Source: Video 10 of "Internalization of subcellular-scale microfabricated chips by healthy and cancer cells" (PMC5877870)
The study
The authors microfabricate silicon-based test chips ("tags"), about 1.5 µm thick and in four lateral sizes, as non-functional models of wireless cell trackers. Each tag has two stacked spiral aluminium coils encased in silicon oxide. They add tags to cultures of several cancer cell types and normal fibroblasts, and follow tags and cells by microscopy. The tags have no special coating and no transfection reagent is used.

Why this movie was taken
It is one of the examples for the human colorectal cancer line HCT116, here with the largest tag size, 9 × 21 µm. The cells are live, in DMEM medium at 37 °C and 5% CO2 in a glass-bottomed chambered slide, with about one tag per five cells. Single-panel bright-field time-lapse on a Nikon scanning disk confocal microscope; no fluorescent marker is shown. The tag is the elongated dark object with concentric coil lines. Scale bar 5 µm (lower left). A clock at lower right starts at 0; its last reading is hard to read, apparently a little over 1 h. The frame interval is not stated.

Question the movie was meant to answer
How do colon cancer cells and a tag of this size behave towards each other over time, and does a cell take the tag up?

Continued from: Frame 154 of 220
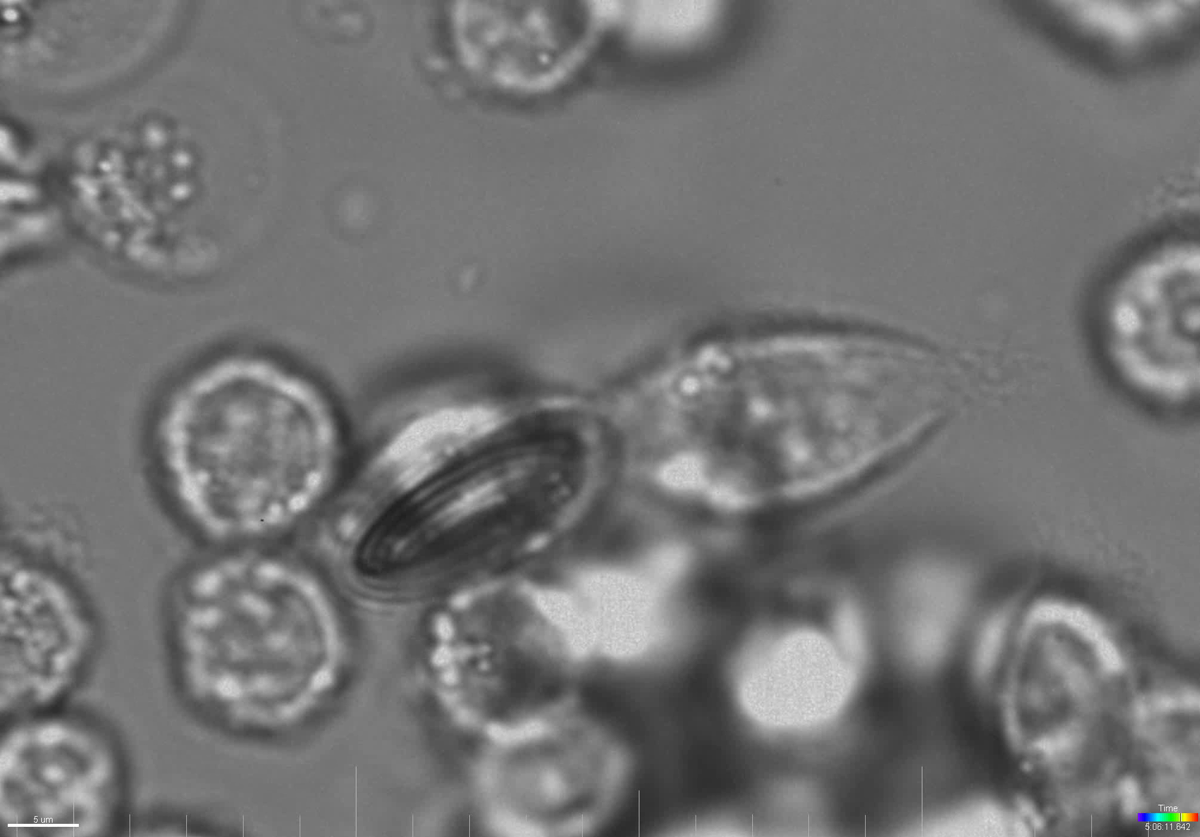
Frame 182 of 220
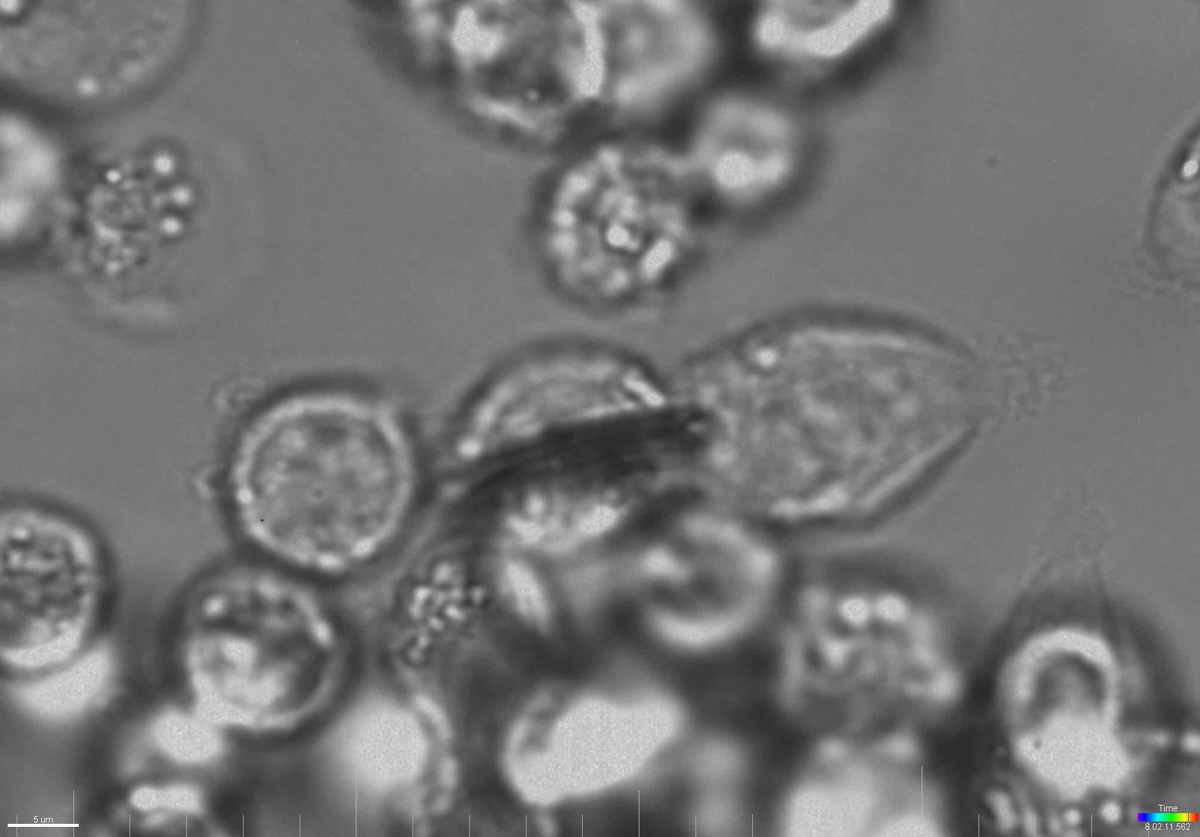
The tag-bearing HCT116 cell now holds its chip almost edge-on and, mainly in the last 12 minutes, tows it about 8 µm toward the larger cell. The chip rolls steeply within about ten minutes of 5:06 and mostly stays so to 6:02, while its long axis swings about 20°, also late. Tension and crowding probably hold it there.

The bright patch on the upper flank ends abruptly at about 5:34, and in the same two minutes a similar patch appears over the left pair's upper cell. A rounded cell floating above, probably the old neighbour, most likely crossed from one to the other. What it leaves behind is a clear, domed, granular outline ending on the chip, so the host has cytoplasm of its own there. Brighter granular material lies opposite, though some may belong to a cell underneath. This fits a host rounding up around a plate through its middle, but two cells sandwiching the chip could look similar. The far-end rim can be followed to about 5:22, then is lost where the chip meets the larger cell.

The larger cell shortens and broadens but keeps its fringe and contact. In the left pair, the lower cell is briefly drawn into a teardrop at the junction, then rounds, consistent with adhesive load. The beaded cell's wide rim persists for nearly an hour, supporting lasting swelling from membrane damage. Above, cells drift in, sharpen and cluster.

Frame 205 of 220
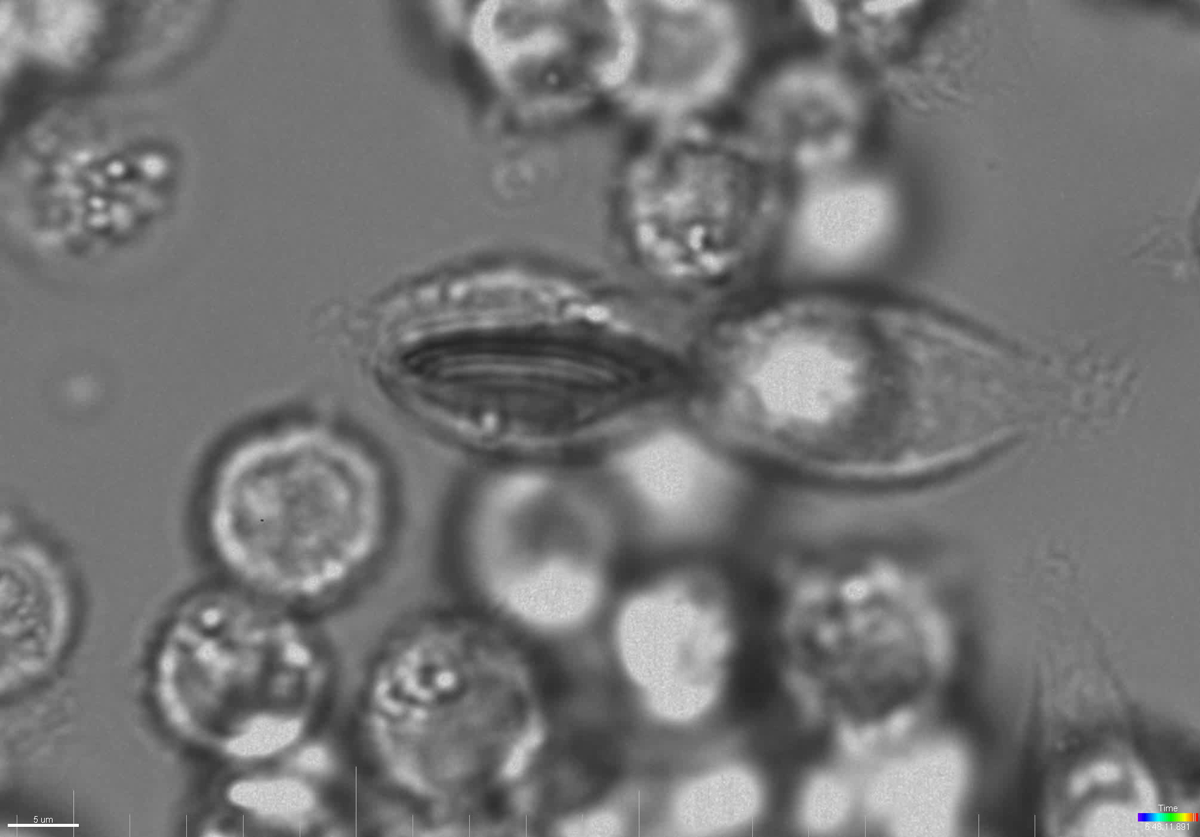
The tag-bearing HCT116 cell now looks like one tapered cell built around its chip, the strongest case yet for engulfment. As neighbours draw away, a granular cytoplasmic strip emerges along the chip's lower flank by about 6:18. By 6:48 this strip and the upper dome form a lens-shaped outline converging at the near tip, making two sandwiching cells less likely. Some of the bright material opposite the dome did belong to a neighbour, now a separate round cell. Overlap at the far junction still prevents proof of closure.

The chip first tilts more steeply, then swings back about 30° and rolls its coils open, mostly after 6:32. The host lengthens as a fine fringe appears at its near tip, probably protrusive adhesion replacing cortical rounding, with the rigid chip bracing its length. It remains joined to the larger cell, which also elongates; the bright patch there is probably an overlying cell.

The left pair holds. The beaded cell's wide rim fades, perhaps through rupture or defocus.

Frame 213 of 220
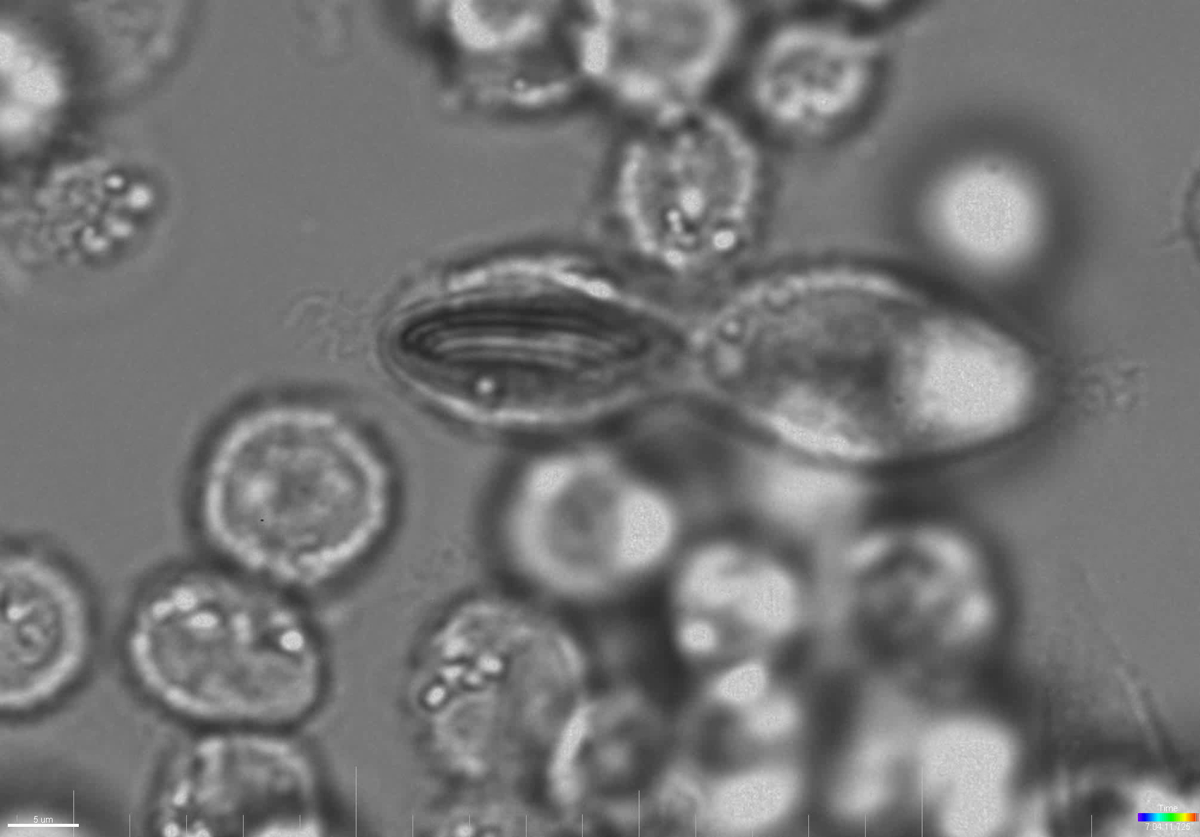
The HCT116 host now appears to surround its chip on all sides, with only a narrow junction joining it to the larger cell. By 7:04 the overlap there has cleared. Host outlines above and below run past the chip's far end and converge at a pinched waist, so the region I could not judge now favours closure. A thin rim also rounds the near tip. Bright-field still cannot show whether membrane has sealed over both chip faces. Orientation changes little, consistent with the host bracing itself along the chip. Its near fringe now lies just beyond a smoother tip, so it may be retraction fibres.

The larger cell keeps its taper until the last two minutes, when its tip looks blunt just as the bright patch, which has slid about 10 µm along it, reaches that end. An overlying cell masking the taper is therefore likelier than contraction, and the fringe beyond the tip persists.

The left pair holds, but its lower cell changes shape: it lengthens from nearly round, about 11.5 µm, to an oval about 13 µm long with little change in outlined area, as a cell entering anaphase might, though pressure from its neighbours could also flatten it. A cell beneath it sharpens, probably as it settles.

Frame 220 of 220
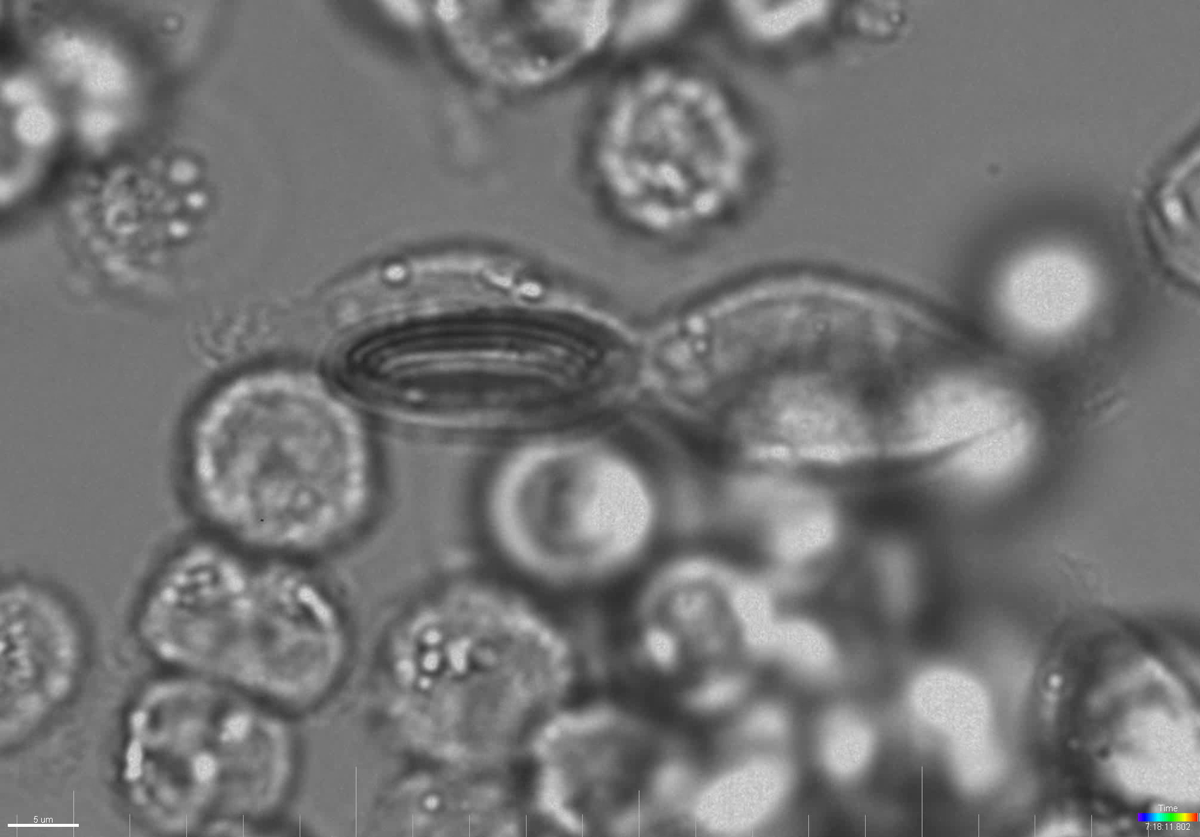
The HCT116 host is spreading around its cargo, and the chip now sits off-centre within it. From 7:04 to 7:18 host and tag shift about 3–4 µm toward the left pair, and the larger cell's host-facing end follows, supporting a coupled junction. In the second half, the upper cytoplasm widens into a broad, thin-edged dome with bright granules, while the lower strip thins. Actin-driven spreading probably pushes this margin out toward the fringe, which suggests the fringe marks glass contact. The chip's near end now abuts the left pair's upper cell, so closure there is again hard to judge.

The bright patch slides back and forth, ending beyond the larger cell's lower edge, and the larger cell's tip looks tapered again whenever the patch withdraws. The patch is therefore probably an overlying cell.

The pair's lower cell keeps lengthening, to about 14 µm, within one continuous outline, and then develops a notch on the side facing its partner. Steady elongation followed by a notch fits anaphase and the start of a cleavage furrow better than two cells sliding apart, but no chromosomes can be seen and the touching partners could dent it. After about 4.5 hours of joint movement, uptake is the best reading, but sealing remains unproven.

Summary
HCT116 cells are weakly phagocytic epithelial tumour cells. To take up an uncoated chip about twice their own width, they would have to adhere to it, probably through adsorbed serum protein, and advance actin-driven membrane around it. For roughly the first 1.5 h the round, loosely held cells mainly jostle and join one another. One touches the tag reversibly, while the tag hardly moves. Then two touching cells arrive together, rock the tag briefly near 1:40, straddle it, and by 2:12 sit side by side at its far end. By 2:26 the tag has swung about 30° and tilted; from 2:28 the swing reverses as one of the two spreads along it. By 2:46 a cell outline appears to enclose the coils, and host and tag then turn together by about 150° until 3:48. Neighbours seem to stop the turning near 4:00. The host later moves its cargo beside the left pair, still joined to its larger partner. A rim around the chip's far end shows near 4:48 and again at 5:06, before the chip turns edge-on. From about 6:18 to 7:18, as overlapping neighbours clear, the host appears as one tapered cell lengthened along the chip, ending with a broad, thin-edged dome. Cortical tension, crowding and, later, protrusive spreading probably drive these movements; none was measured directly.

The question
Partly answered. Early contacts are brief and do not lead to uptake (frames 1–46). One HCT116 cell then captures the tag (frames 74–84) and keeps it for about 4.5 h, turning and carrying it. Uptake is the best reading: cytoplasm lies on both flanks (frame 95), and the host outline passes beyond both chip ends (frame 213), remaining visible above and below the coils in frame 220. Frames 130 and 182 are ambiguous because neighbours overlap. Carriage alone would not be enough: in a companion movie of a colon cancer cell with a 9 × 15 µm tag, the cell holds the tag against its side for several hours before the tag lies inside its outline. Bright-field cannot show membrane sealed over both chip faces; limited depth resolution also blurs internal against surface-bound in imaging cytometry of silicon oxide microchips [PMC11339096]. Internalisation is therefore likely but unproven. The clock reaches 7:18, longer than the background suggests. One tag in one field cannot give an uptake frequency.

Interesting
1. The host rounds around the steep chip, then lengthens along it (frames 182–220). The rigid chip may act as an internal brace that biases spreading and polarity. Confidence is moderate, since the larger cell spreads without a visible tag. Compare spreading with chips of different sizes, using labelled actin and membrane.

2. Host and larger cell arrive as a touching pair (about frame 43), stay together through capture, shift together (frame 151), and end joined at a pinched waist (frames 213, 220). Their bond therefore predates the tag's capture. It could be an adherens junction that transmits force or, as they may be sisters, an intercellular bridge. Coupling is fairly convincing; its nature is a guess. Label E-cadherin and midbody markers, cut the waist by laser, and watch for recoil.

3. The lower cell of the left pair lengthens from about 11.5 to 14 µm between frames 205 and 220, within one outline, and then notches. It may be dividing, which would mean that the culture is still proliferating near a tag-bearing cell. Confidence is low to moderate, because touching neighbours could dent it. Longer imaging with labelled chromatin would decide. It would also show whether an HCT116 host can divide, as a companion movie reports for a melanoma cell with a tag of this size.

